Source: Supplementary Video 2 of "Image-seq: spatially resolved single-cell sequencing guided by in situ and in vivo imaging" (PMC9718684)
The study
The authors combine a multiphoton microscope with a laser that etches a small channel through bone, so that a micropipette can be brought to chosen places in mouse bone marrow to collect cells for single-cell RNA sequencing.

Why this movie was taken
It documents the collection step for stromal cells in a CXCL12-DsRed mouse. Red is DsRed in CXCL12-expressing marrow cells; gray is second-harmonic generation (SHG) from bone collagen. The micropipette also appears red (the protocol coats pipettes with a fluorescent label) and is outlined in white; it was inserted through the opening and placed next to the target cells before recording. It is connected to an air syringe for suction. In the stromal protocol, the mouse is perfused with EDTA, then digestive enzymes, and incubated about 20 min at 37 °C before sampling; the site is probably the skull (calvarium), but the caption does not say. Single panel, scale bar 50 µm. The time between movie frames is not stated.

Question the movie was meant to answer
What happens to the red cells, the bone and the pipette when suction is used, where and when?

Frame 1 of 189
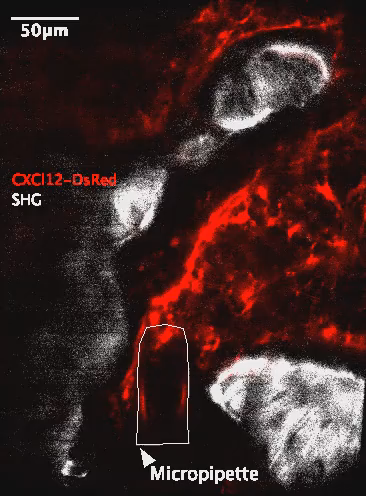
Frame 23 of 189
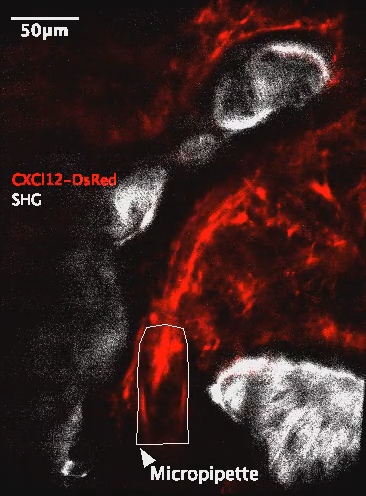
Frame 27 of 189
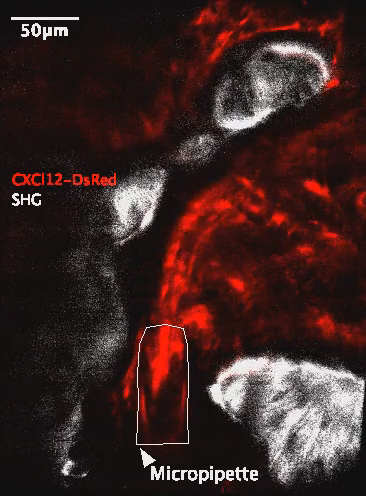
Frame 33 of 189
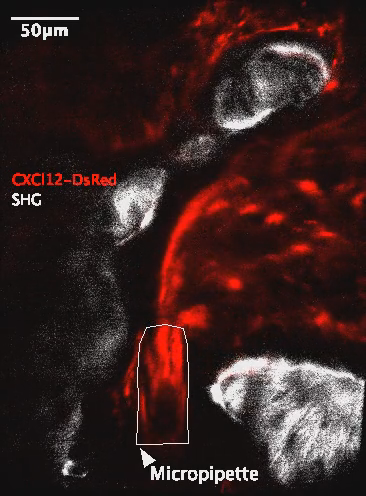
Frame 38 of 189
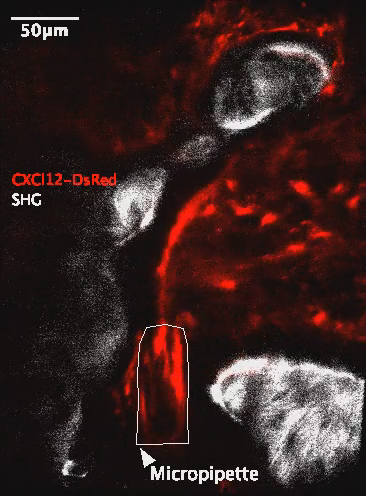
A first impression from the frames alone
The remaining marrow may spring back almost to its starting layout. Comparing first, middle and last frames, a rounded DsRed body near the lower bone sits at one place around frame 45. A similar body lies roughly 35-40 µm away, nearer the cord, around frames 86-97. By frames 108-189 a similar body is within a few µm of the frame-45 place and about 13 µm from the frame-1 place. The final base cell also lies about 5 µm from where a cell lay in frame 1. The notes treat the retreat as recoil that helps create the empty zone. If these are the same cells, the recoil instead restores the original geometry, and the empty zone marks stroma truly lost from this section. It would also mean that digested marrow keeps elastic memory after large strains. Identity is inferred because blending breaks the tracks, shapes differ, and distances are read from contact sheets.

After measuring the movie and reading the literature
One leftover marrow patch springs partway back
When suction dragged enzyme-softened bone marrow toward a pipette and then let go, one small patch beside the lower bone slid most of the way back but stayed about 13 µm from its starting place, while the other two leftover landmarks could not be shown to have returned.

Some tests the claim needs could not be run: raw frames, z-stacks, pressure and time, an undigested control and a second site. The count is 1 of 3 landmarks in one stromal movie, and 0 of 2 other movies, neither a fair test.

Suction drew a strand of CXCL12-DsRed stroma from digested marrow into a pipette. The first reader proposed that what remained sprang back almost to its starting layout. This holds in part for one patch beside the lower bone.

The bone stays fixed to within 0.3 px. A rounded body beside it is still until about frame 22, then moves about 13 µm and creeps slowly through frames 30-54. A stronger pull carries it to 51 µm from its start. From frame 97 it returns, ending 2.6 µm from the frame 45-50 position but still about 13 µm from frame 1. Because it was creeping at frames 45-50, probably under load, that closeness may be partly chance. Blending breaks the track at frames 66-74 and 97-103, so identity was tested by pattern. Body, neighbour and dark gap together match uniquely in frames 48, 86 and 108. In frame 1 the body patch beats all 413 other windows, but the wider pattern and the gap do not match there. Body and neighbour were drawn about 45% further apart and mostly relaxed.

The other landmarks fail. The final base cell resembles frame 1 no better than chance; the cell it was compared with had moved away by frame 48 and is lost in streaks. The column has no counterpart in frame 1, although a local match to frame 48 leaves its origin open; it glides about 45 µm until the end. On a grid of 66 end patches, 3 match frame 1 and 4 match frame 48, all overlapping in the lower area. The void largely marks loss from this plane, since cord-area red falls from 72 to 5.

The return is fast, then slow: about 29 µm in the blended step, then 8 µm with a decay near 20 movie frames, beginning as the strand fades and the pipette empties. Viscoelastic recoil is the simplest cause, but fluid rebound fits the timing too.

Fig. 2e shows this site before and after without the excursion; the text and supplement passages found do not discuss recoil. The nearest opened paper follows embryonic tissue through suction and release, and marrow is already treated as elastic or semisolid. What is left is one partial-return example in marrow: modest interest.

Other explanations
1) Fluid backflow or pressure rebound when the syringe stops or the strand leaves, pushing the patch back. FOR: timing coincides with the pipette emptying; pressure not recorded. AGAINST: by eye, no red material is seen leaving the pipette (not measured), and local stretch relaxes as well. About 30%, possibly together with elasticity.
2) Different cells or another depth. FOR: blending at frames 66-74 and 97-103, one optical section, wide patch and dark gap not found in frame 1. AGAINST: the wide pattern is unique at frames 48, 86 and 108 against 189, and the body patch matches frame 1. About 10% for the lower patch; for base cell and column, origin is unresolved and return is not supported.
3) Stage drift. Excluded: bone shifts no more than 0.3 px.
4) Averaging artefact. Explains doubled bodies and streaks, but not a glide over 80 frames or agreement between frames 46-50 and 180-189.
5) Chance agreement of the end with the frame 45-50 position, which was itself drifting under load. Not excluded: one patch only.
6) Tissue refilling the void. Wrong direction: leftover tissue moves away from the void.

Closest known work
Nearest opened: PMC3011006, frog embryo tissue drawn by micro-aspiration and released, both phases fitted by power-law viscoelasticity. Same: tissue followed during suction and after release. Differs: controlled small pressure and known time, no digestion or tearing, no single-cell landmarks, not marrow.
PMC6862744 (opened): review giving marrow stiffness of about 0.3 kPa centrally to 40-50 kPa near bone and calling marrow stroma semisolid; makes some elastic return expected.
PMC11469229 (opened): models marrow as linear elastic, 10 kPa; simulation.
PMC10045894 (not opened, abstract): viscoelastic spheroid aspiration.
PMC13734012 (not opened, abstract): tendon fibre recoil after laser cutting, reduced by hyaluronic acid depletion.
Left as new: a cell-resolution example, in one patch of digested mouse marrow in place, of large displacement followed by partial return. The search covered titles and abstracts of open papers only.

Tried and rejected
Self-updating template tracking: went against the motion (window stayed near x=324 while the peak went to x=280). Small shifts round to zero and the window slips off, so peak following and long-range template searches were used.
Patch search limited to 20 px gave only 0.65 for frame 86; whole-field gave 0.95.
Column relaxation time: no plateau within the movie, not quoted.
Averaging window from noise autocorrelation: no window quoted.
A kymograph at y 214-232 seemed to link the frame-1 cell to the base cell; frame views show overlapping streaks there, so it was not accepted.
Own earlier wording "returns to its resting place after the first tug" dropped: the body was still creeping during that pause.

